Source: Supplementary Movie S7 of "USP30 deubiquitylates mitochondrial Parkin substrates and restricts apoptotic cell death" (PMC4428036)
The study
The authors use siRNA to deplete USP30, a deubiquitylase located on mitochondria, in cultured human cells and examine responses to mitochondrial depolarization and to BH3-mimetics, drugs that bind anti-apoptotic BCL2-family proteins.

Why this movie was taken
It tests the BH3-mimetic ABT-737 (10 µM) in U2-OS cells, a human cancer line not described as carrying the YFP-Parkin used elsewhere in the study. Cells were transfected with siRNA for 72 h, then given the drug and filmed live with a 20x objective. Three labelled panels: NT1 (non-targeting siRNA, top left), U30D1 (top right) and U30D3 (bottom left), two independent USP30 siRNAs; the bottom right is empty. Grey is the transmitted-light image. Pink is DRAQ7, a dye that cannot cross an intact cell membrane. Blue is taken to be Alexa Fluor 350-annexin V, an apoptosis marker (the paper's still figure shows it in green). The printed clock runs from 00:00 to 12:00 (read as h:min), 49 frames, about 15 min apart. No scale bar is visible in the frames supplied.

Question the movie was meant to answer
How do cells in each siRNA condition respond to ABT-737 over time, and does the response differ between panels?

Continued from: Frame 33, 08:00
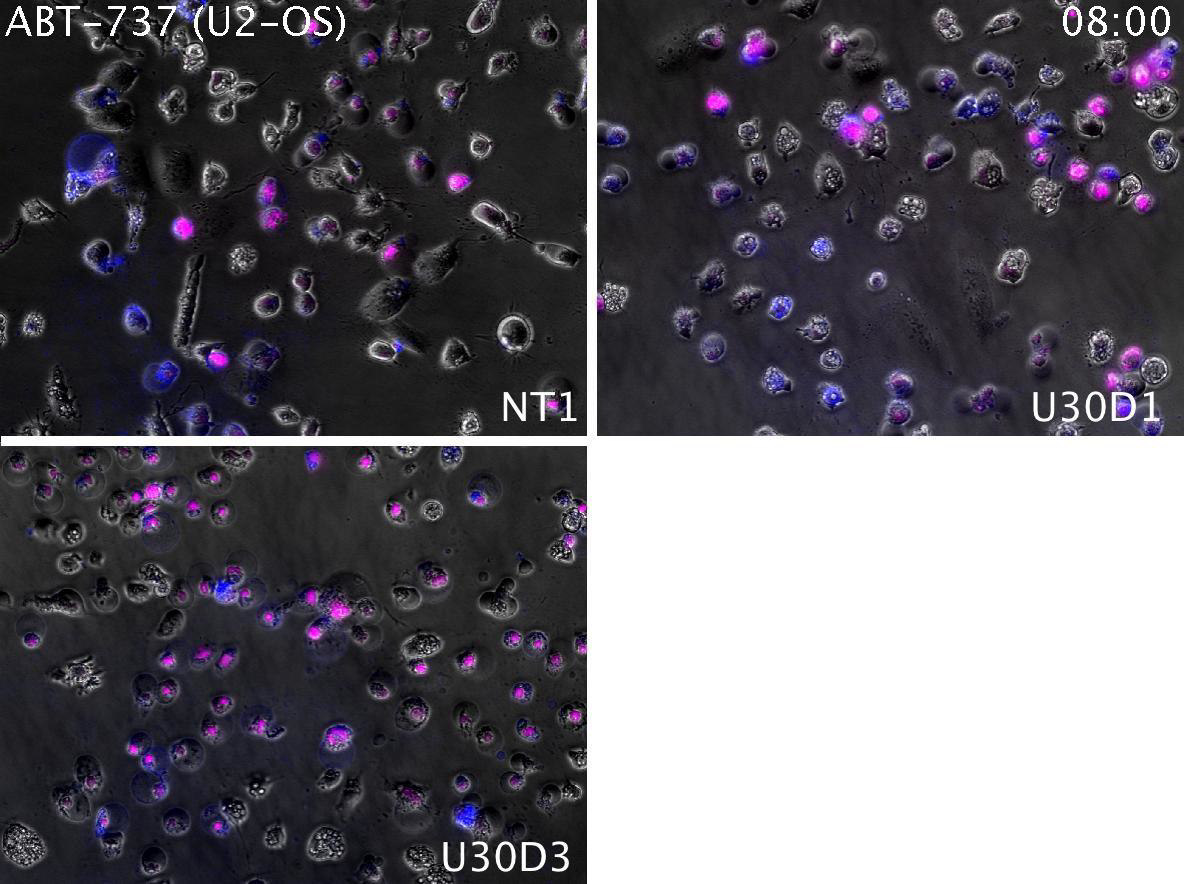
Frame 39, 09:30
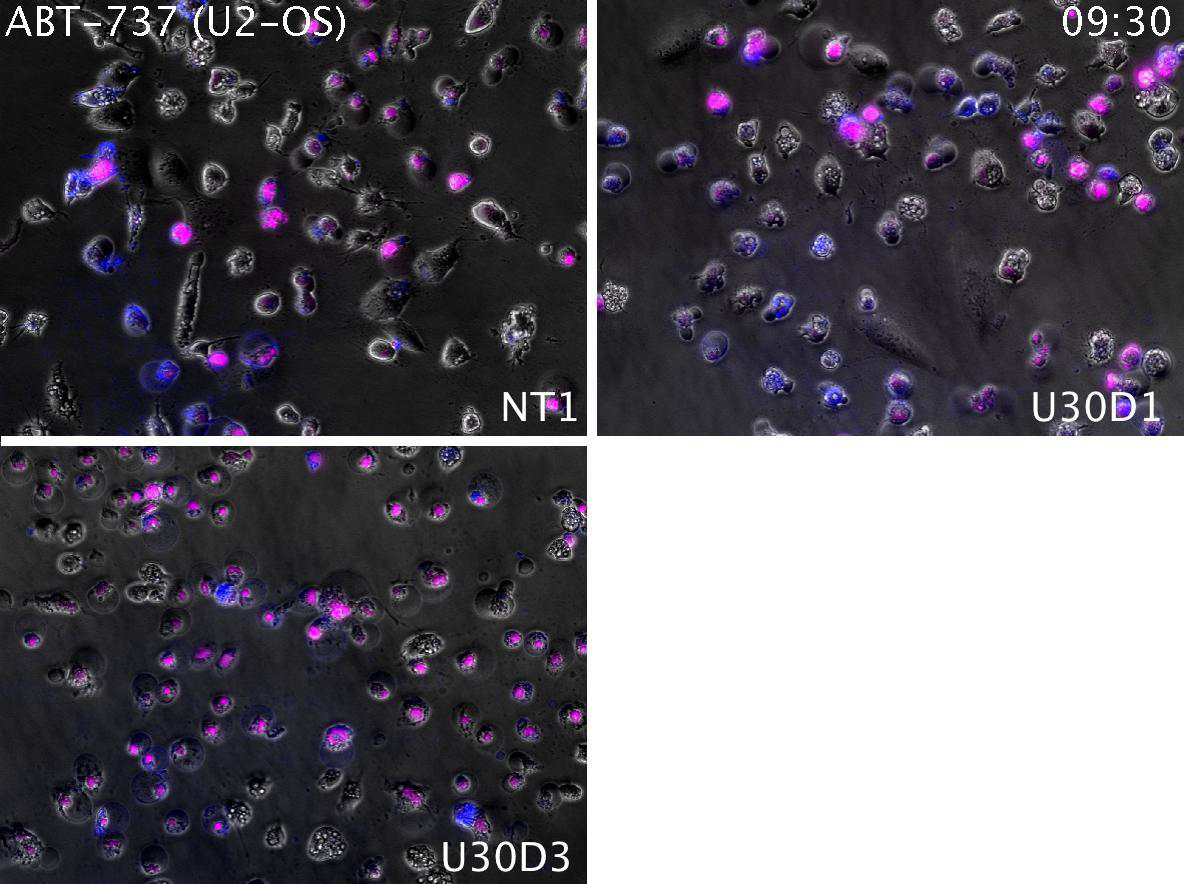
A control cell that had stalled as a smooth sphere loses its calm cortex: NT1's round cell begins to bleb around 08:30 to 08:45 and is a lobed, granular cluster by 09:30, with no visible division. If it was in mitosis, two outcomes are known from other work: MCL-1 is degraded during prolonged arrest and can act as a death timer, or the cell slips back to interphase undivided (PMC4868679). The first would remove the protector ABT-737 leaves in place. The cell still excludes DRAQ7 and its annexin V remains confined to attached specks, so its death is not established, and chromosomes are not labelled.

Lysis also shows its final step. In NT1, a large annexin V-coated balloon with weak DRAQ7 persists until 09:15, then collapses as the cell brightens with DRAQ7, suggesting that a partly leaky membrane finally ruptured. That balloon had stood since about 01:00, so swelling can precede rupture by hours. In U30D3, a blebbed cell loses its blebs near 08:30, swells into a clear balloon and admits DRAQ7 within about half an hour. A large granular cell and a spiky one follow, leaving fewer holdouts.

Many isolated U30D1 cells still exclude DRAQ7, but swelling is reaching them: an annexin V-positive cell near the top balloons from about 08:45. U30D1's two flat cells survive, and one becomes more elongated and better defined, so it is probably alive and motile.

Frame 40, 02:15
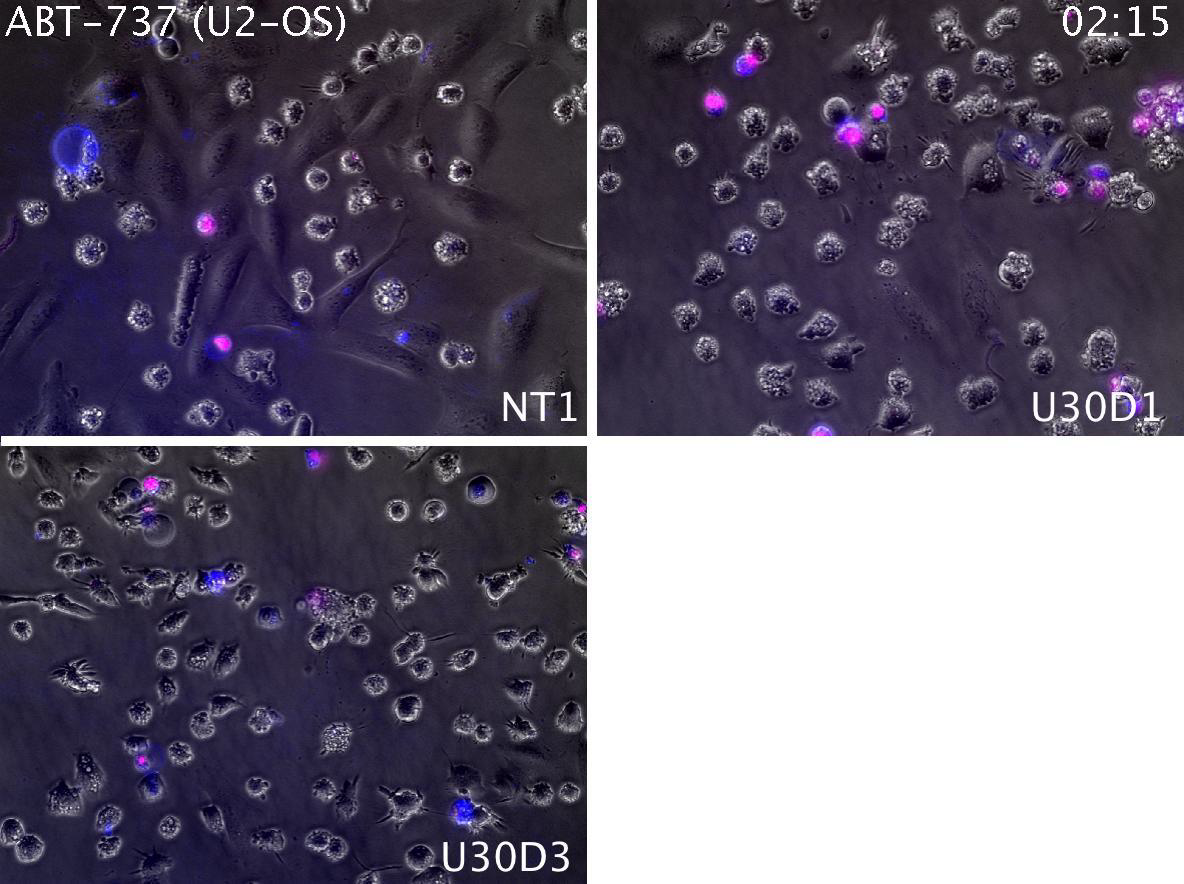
No new event can be read here: the clock and image repeat the earlier 02:15 frame unchanged, so the cells have not recovered and the state at 09:45 is not shown.

The repeat is useful only as a reference beside 09:30. At 02:15, control NT1 still has many flat, probably living cells among its blebbed ones, while nearly all USP30-depleted cells have contracted. By 09:30 most NT1 cells have contracted too, so the clearest difference is how early cells commit to death, consistent with USP30 loss lowering the threshold for BAX/BAK activation.

Contracted U30D3 cells, many still held by retraction fibres, mostly exclude DRAQ7 at 02:15 but are largely DRAQ7-positive by 09:30. Many U30D1 cells contracted by 02:15 are still unlabelled or only faintly labelled at 09:30, so commitment and membrane rupture are separately timed.

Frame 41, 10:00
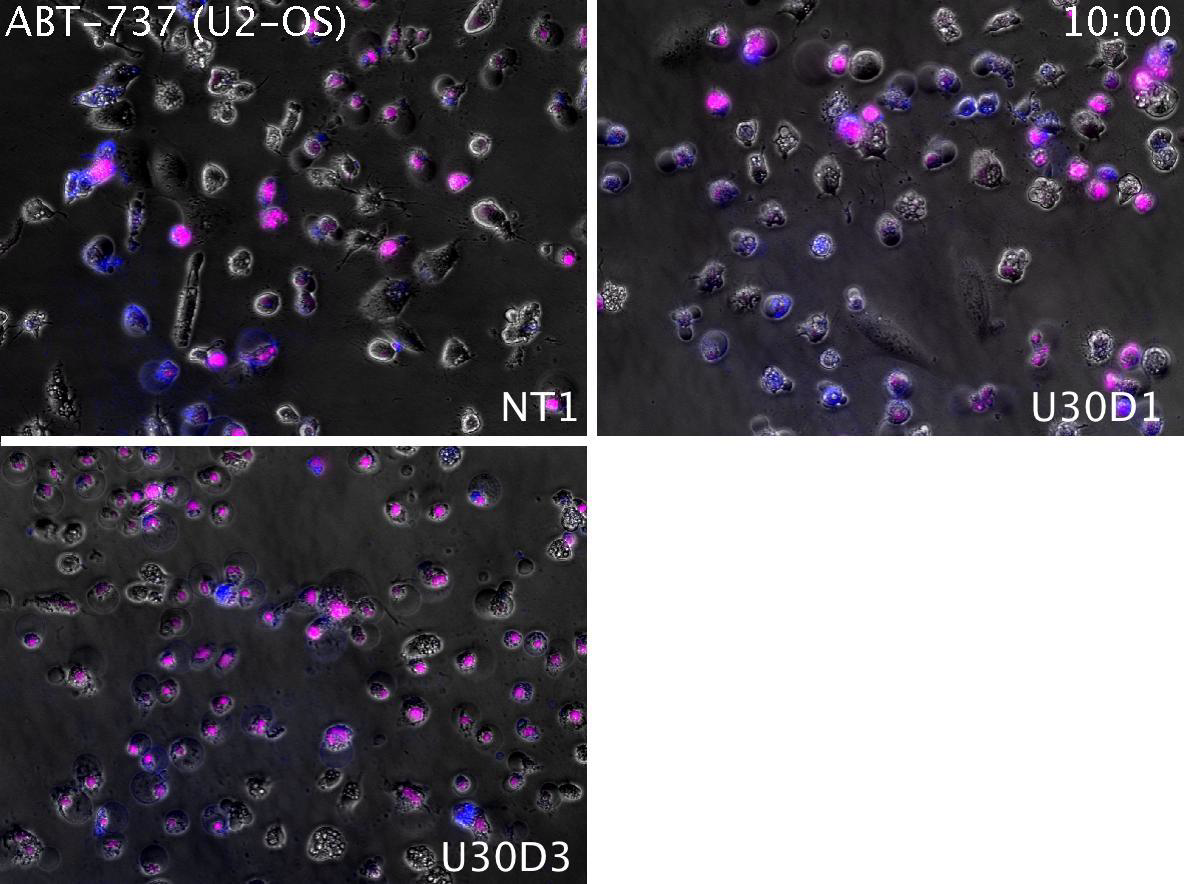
From 09:30 to 10:00 the populations change little, because nearly all commitment to death is already past. NT1 has a small flat group near the centre-left and a few partly retracted, granular cells; most of its others contracted by about 05:00. ABT-737 alone therefore kills most control cells, and USP30 loss mainly appears to bring death forward.

The clearest new event is in U30D1. A flat cell near the top, which had survived among contracted neighbours and drawn in its edges by 09:30, is a smooth sphere by 10:00 without annexin V or DRAQ7. It could be entering mitosis or retracting before death; the smooth rounding resembles NT1's earlier sphere.

Membrane failure follows a different ranking from contraction. By a rough count, nearly three-quarters of U30D3's contracted bodies admit DRAQ7, the dye filling compact, probably nuclear, patches inside clear balloons, against under half in both U30D1 and NT1. In NT1, a two-lobed cell contracted by 02:15 shows only faint DRAQ7, and a rod-shaped one still excludes it. In U30D1, annexin V is widespread and several isolated cells show weak DRAQ7, so its holdouts are slowly leaking. A DRAQ7 endpoint alone would miss U30D1's early commitment.

U30D1's two central flat cells remain spread and unlabelled, probably protected by MCL-1 or incomplete knockdown.

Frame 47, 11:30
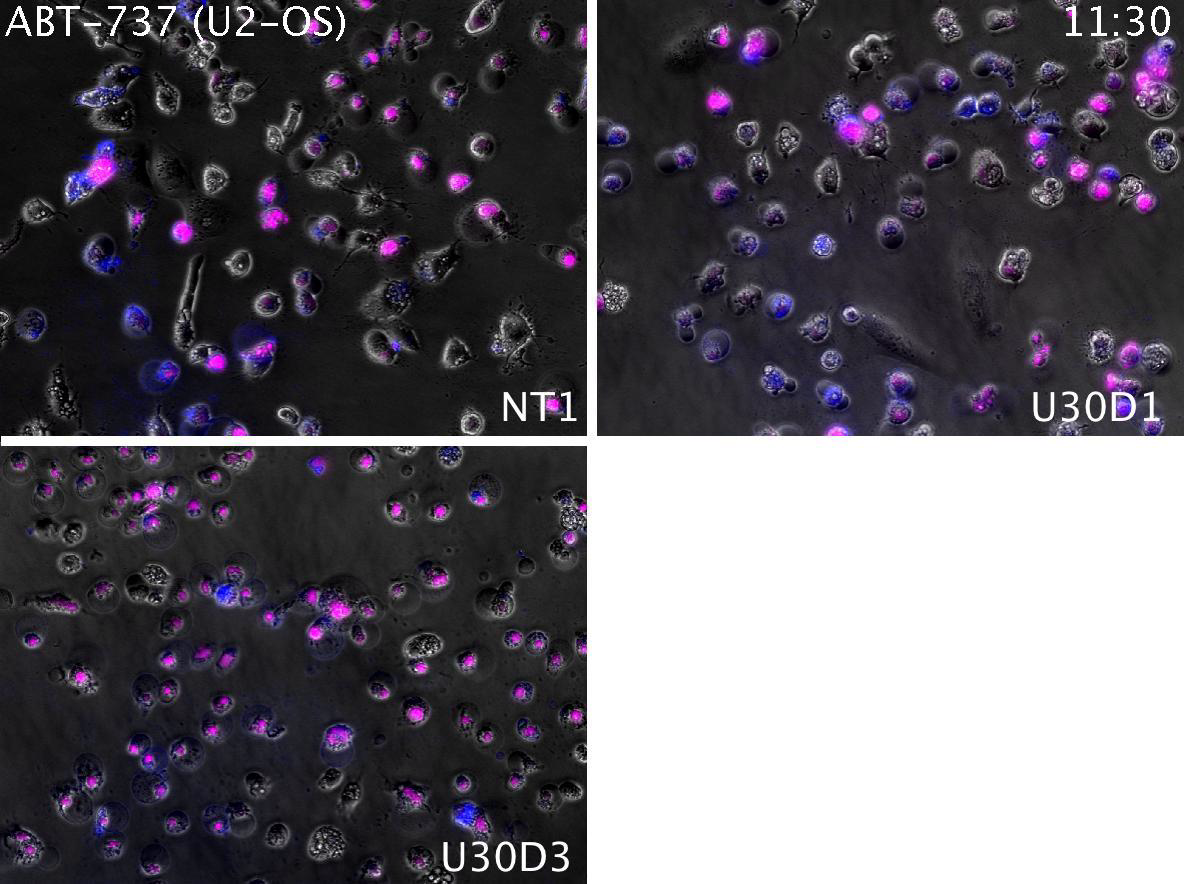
Most cells are already committed to death, so this interval mainly shows their bodies failing one by one. In U30D1, an isolated cell that had kept its blebs for hours loses them by 10:15 and carries a clear balloon by 10:45, yet DRAQ7 stays weak to 11:30. Its cortex probably gave way before its membrane leaked freely, so this cell takes the swelling route seen in U30D3, only later. The smooth U30D1 sphere near the top, flat until about 09:30, becomes lobed at about 11:15 without visibly dividing. Late contraction or an abnormal mitotic exit could explain it.

In NT1, a contracted cell at the right with faint DRAQ7 balloons by 10:30 and becomes strongly DRAQ7-positive by 11:30, giving leak, swelling and fuller loss of barrier in one cell. A blebbed cell at the left edge smooths and gains annexin V. The former NT1 sphere loses its blebs by about 10:45 and flattens into a smoother body with spiky edges, still excluding DRAQ7. It may therefore have left mitosis undivided and partly respread, though cortical remodelling in a dying cell is not excluded. The rod-shaped cell still excludes dye.

U30D3 barely changes; a few granular holdouts remain. NT1's flat group and U30D1's two flat cells persist, so resistance is rare but not confined to one condition.

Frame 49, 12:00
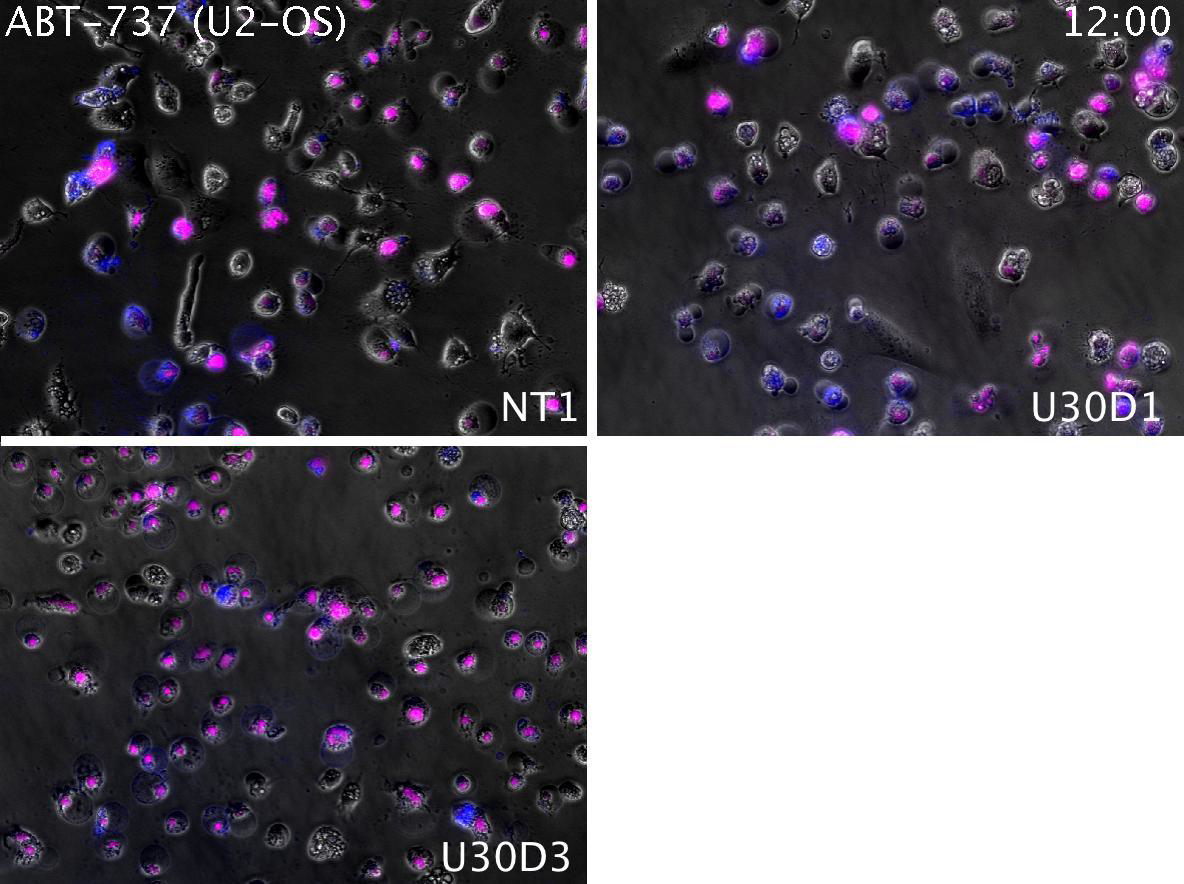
Dying cells keep passing from contraction to swelling, with no new wave of death or of DRAQ7 entry, but the control still recruits a late casualty. A flat NT1 cell lying beside an annexin V-coated balloon draws in from about 11:15 to 11:30 and is a small refractile ball by 11:45. In NT1, a compact round cell beside the lower right edge puts out a clear balloon by 11:45 that is still there at 12:00, while a lobed cell near the rod-shaped one smooths into an oval. Both fit a failing cortex with a barrier that mostly holds. In U30D1, the cell that became lobed at about 11:15 is already a smoother, elongated body; rapid swelling or partial re-flattening after rounding could both give this shape, and it excludes DRAQ7. U30D3 is essentially unchanged.

NT1's flat group and U30D1's two central flat cells, with another near its upper edge, outlast the movie. Overall, ABT-737 kills most cells in every condition, but both USP30 siRNAs bring contraction forward. That supports a lowered threshold for mitochondrial apoptosis, although mitochondrial pore formation was not imaged. Lysis timing differs between the siRNAs and should not be used as the measure.

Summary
BCL-2, BCL-XL and BCL-w restrain BAX/BAK on the mitochondrial outer membrane. From other work, ABT-737 blocks those three but largely spares MCL-1 (PMC3477050). USP30 removes ubiquitin on the same membrane.

At 00:00, most U2-OS cells in every panel are spread and exclude DRAQ7. USP30-depleted cells contract and bleb in a near-synchronous wave: the contracted area reaches half its rise at about 00:30 in U30D1 and 00:50 in U30D3, and both are nearly complete by about 01:15 to 01:30. NT1 cells contract in numbers only from about 01:00 and one by one, reach half near 01:25 and are largely contracted only by about 05:00.

Contracted cells mostly keep their membranes intact at first. Annexin V builds on U30D1 cells by 03:30, about two hours after they contracted. Membranes balloon, in a few cells within an hour of contracting, and later admit DRAQ7: in U30D3 from about 03:00, in NT1 faintly from about 05:00 and strongly mainly after 06:45, and slowly and incompletely in U30D1. This fits apoptosis ending in secondary necrosis without phagocytes. A few flat cells in NT1 and U30D1 survive to 12:00. The frame that should show 09:45 repeats the 02:15 image and carries no new information.

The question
Partly answered. ABT-737 kills most cells in all three conditions, but contraction comes earlier and more synchronously with both USP30 siRNAs. The frames at 00:45 and 02:15 show this best; by about 05:00 the control has nearly caught up, so the difference is mainly in timing. Agreement between the siRNAs supports a USP30 effect, although they differ from each other by about 20 minutes. In the companion movie of MCF7 cells (Movie S8), many depleted cells contract early while most controls stay attached to 12:00, which supports the same direction in a second line. DRAQ7 entry ranks the panels differently: by 10:00 about three-quarters of U30D3's contracted bodies are positive, against under half in both U30D1 and NT1, so it should not measure commitment. The movie has one field per condition and no drug-free, caspase-inhibited or rescue control. It does not show knockdown level or BAX/BAK pores, so the mitochondrial mechanism remains inferred.

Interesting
1. Early contraction does not predict early lysis. U30D1 cells contract first, yet many exclude DRAQ7 for hours after U30D3 cells admit it. ATP reserves, GSDME (DFNA5) or siRNA off-targets could explain this. NINJ1 could drive the final rupture, but in other work its loss cut LDH release, not small-dye entry, in secondary necrosis (PMC10657445). The observation is firm, the cause open. Test with siRNA-resistant USP30, an ATP sensor and GSDME or NINJ1 knockdown, scoring DRAQ7 and LDH together.

2. Rare flat cells survive 12 hours beside dying neighbours, and one in U30D1 changes shape, so it is probably alive. High MCL-1 or poor knockdown could protect them. Survival through the movie is clear, its cause a guess. Test by adding an MCL-1 inhibitor and staining survivors for MCL-1 and USP30.

3. Rounding and blebbing are not always terminal. A U30D3 cell divides at 00:45 and its daughters reattach before both contract by 02:15. An NT1 cell is lobed at 00:15, lies flat again by 04:15 and contracts only near 04:45. Another NT1 cell is a smooth sphere from 06:00, blebs from 08:30, then flattens by 11:30 without visible division or DRAQ7; a U30D1 cell rounds by 10:00 and becomes lobed at 11:15. Mitotic delay and slippage, with MCL-1 loss tipping some cells to death (PMC4868679), could explain the undivided cells. The division is clear, the rest uncertain without a DNA label. Test with H2B and MCL-1 reporters.

